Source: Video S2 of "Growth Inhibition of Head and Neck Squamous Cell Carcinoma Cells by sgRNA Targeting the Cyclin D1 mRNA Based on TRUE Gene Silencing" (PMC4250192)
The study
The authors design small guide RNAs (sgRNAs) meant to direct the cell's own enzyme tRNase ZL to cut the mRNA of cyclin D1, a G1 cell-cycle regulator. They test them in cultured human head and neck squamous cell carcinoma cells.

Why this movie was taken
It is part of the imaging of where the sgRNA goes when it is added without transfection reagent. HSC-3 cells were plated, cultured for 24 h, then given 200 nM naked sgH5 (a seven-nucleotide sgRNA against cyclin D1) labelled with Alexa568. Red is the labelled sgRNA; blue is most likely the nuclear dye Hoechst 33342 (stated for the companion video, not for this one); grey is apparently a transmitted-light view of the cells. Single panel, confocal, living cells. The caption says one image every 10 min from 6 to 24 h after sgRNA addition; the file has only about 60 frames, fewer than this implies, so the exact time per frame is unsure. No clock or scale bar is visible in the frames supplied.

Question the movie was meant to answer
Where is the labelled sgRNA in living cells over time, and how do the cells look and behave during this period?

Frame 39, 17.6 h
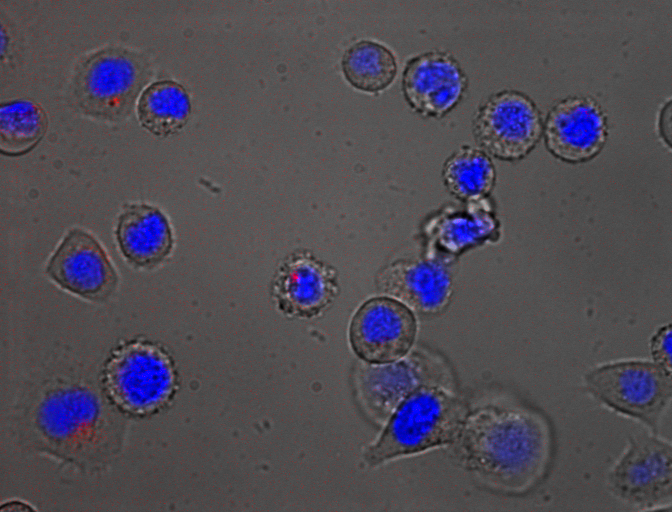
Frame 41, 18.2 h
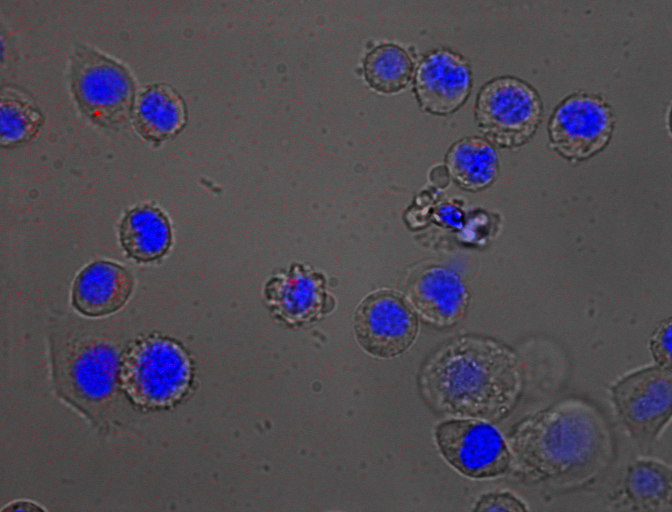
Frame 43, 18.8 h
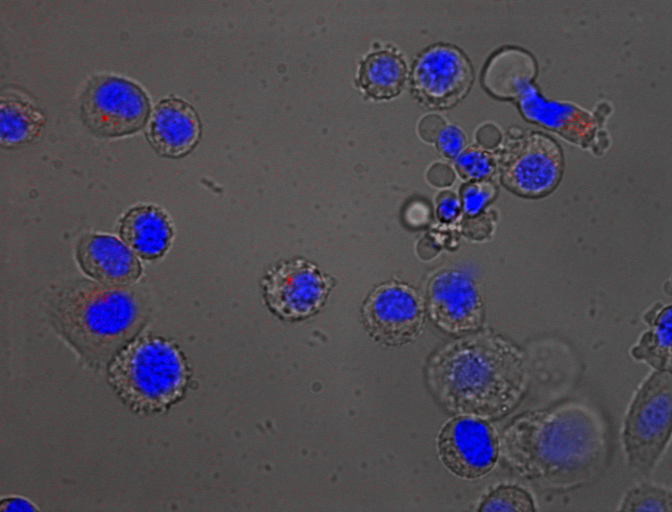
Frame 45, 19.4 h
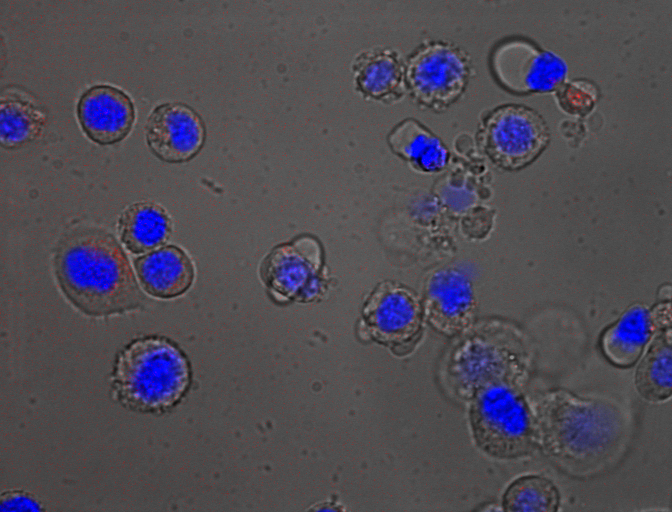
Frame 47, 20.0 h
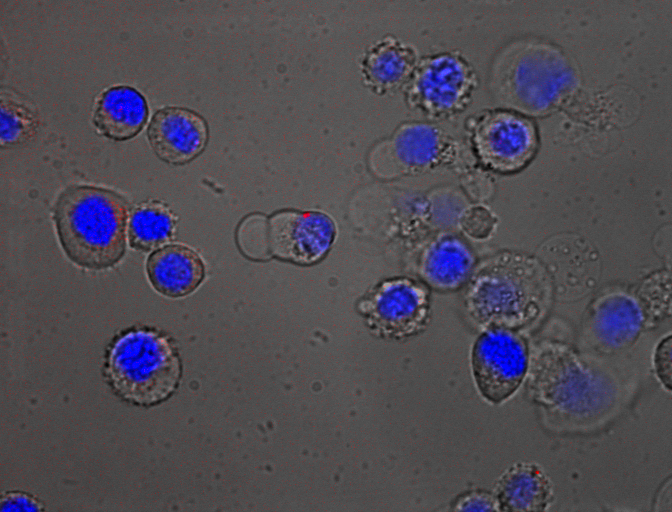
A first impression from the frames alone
A single polar balloon, unlike many small blebs, comes shortly before lysis. Seen: four cells form one wide, clear, label-poor balloon with the nucleus at its base or drawn into it (18.8-19.4 h in the chain and at the edge, 20.0-20.3 h in the isolated cell). Each becomes pale within a few frames. Cells with many small blebs often last for hours or respread. Inference: going from many blebs to one stable balloon may mark irreversible loss of cortex or of volume control. Ballooning is known from several lytic death routes as well as late apoptosis, so the route is open.

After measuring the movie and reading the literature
Some dying cancer cells balloon, then fade
In a film of cultured mouth-cancer cells, 4 of the 11 cells seen to turn pale first formed one big clear balloon with the nucleus at or in its base and faded one to three frames later, while the other seven paled with several balloons, a partly hidden cap, or none.

The film shows HSC-3 cells given a labelled guide RNA against cyclin D1. Most round up, many bleb, and some turn into pale ghosts. No death marker, rupture dye or untreated time-lapse exists for it, so how and why they die is inference.

The four named cells do what the reader said. The isolated cell carries small blebs for about 22 frames, swells two or three clear balloons, then one, takes its nucleus to the balloon's base, and is pale within one or two frames. The far-end cell goes from several wide blebs to one balloon in a single frame; its nucleus squeezes through the neck while the red puncta stay in the opposite half. That balloon has no red above background, against a cytoplasm mean of 38. The right-edge cell is the only one measured through paling: nuclear signal falls from 135 to 56 in five frames and the dark cell edge fades, while an intact cell keeps its edge. Single balloon to paling takes one to three frames; the frame interval is uncertain.

The generalisation is weaker. Of 11 paling cells, counted unblinded, 4 had a single polar balloon and a fifth, partly out of view, a one-sided cap. Three had several wide balloons or blebs, two swelled evenly with no balloon beforehand, and one went from many blebs to broad swelling. In three of the four key cells the balloon came after several wide ones. Some measurements count against a clean switch: the isolated cell dimmed a frame before its balloons and then partly recovered, two other nuclei were already dimming, and balloon texture is not always lower than cytoplasm. One cell lost two wide pockets and lasted about 20 frames. No single balloon was seen to reverse, but four or five cells cannot show irreversibility.

The likely biology is ordinary: terminal ballooning as dying cells pass into secondary necrosis. A neighbour with fragmented nuclei balloons and pales too, and the authors report caspase 3/7 activity under this treatment. Blebbing, ballooning and lysis are already described, with a mechanism, for caspase-3-cleaved DFNA5. A single-bubble death after UV and cold is also known, but is retarded at 37 C. Light damage with the nuclear dye could be the trigger.

The paper reports apoptosis in a subset of cells in this very video; the passages and figures examined do not describe balloons. The finding is real, modest and known in kind.

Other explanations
1. Light damage from repeated nuclear-dye excitation, as trigger (about 50%; compatible with the above, so the figures need not sum to one). For: nearly the whole field rounds up, while the 24 h stills of treated cells are mostly spread (Fig 2A); Hoechst phototoxicity at high-resolution objectives cannot be excluded. Against: no unlit or untreated time-lapse; untested.
2. Nuclear 'bubbling death' after UVC and cold shock, about 7%. For: one balloon per cell, nucleus at its base. Against: retarded at 37 C; here several balloons come first in 3 of 4 cells; no UVC.
3. Primary gasdermin or MLKL lysis without apoptosis, about 15%. Cannot be separated without markers.
4. Focus or display artefact, about 3% for the balloons; a focus shift may explain part of the dimming (isolated cell f44). Against: neighbours stay sharp in the same frames, control edge contrast is stable, no repeated frame.
5. Division: not favoured, as none of the four yields spread daughters.

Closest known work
Nearest, PMC5216131 (opened at passages): caspase-3 cleaves DFNA5; apoptotic cells begin with blebbing and end with ballooning and lysis, by time-lapse confocal. Same: order of blebs, balloon, lysis. Differs: macrophages and 293T, etoposide or virus, molecular proof; single versus several balloons not scored in the passages read. Left as new: only the per-cell detail in HSC-3 (4 of 11).
PMC4480731 (opened at passages): one large bubble from the nucleus per cell, then dye uptake, contrasted with reversible small blebs. Differs: UVC plus cold, retarded at 37 C.
PMC11468280 (opened at passages): Hoechst live-imaging toxicity.
Abstracts only: PMC6288192, PMC8720079, PMC12401683 (gasdermin E, NINJ1); PMC3513597 (oncosis); PMC3206950 (nuclear material in large blebs).

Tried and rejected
First measurement script gave no output and was rerun smaller. Automatic paling measurement failed in three of the four cells because the tracker lost them. Splicing and saturation checked: no repeated frame. Left-edge cell tried as a counterexample (cap retracting with survival) and rejected: pale and motionless afterwards. Top-middle cell with wide pockets at f31 kept as a weak counterexample. 'Balloon is needed for lysis' rejected: 2 of 11 paled without one beforehand. Searches on necrotic ballooning and single blebs found nothing closer.

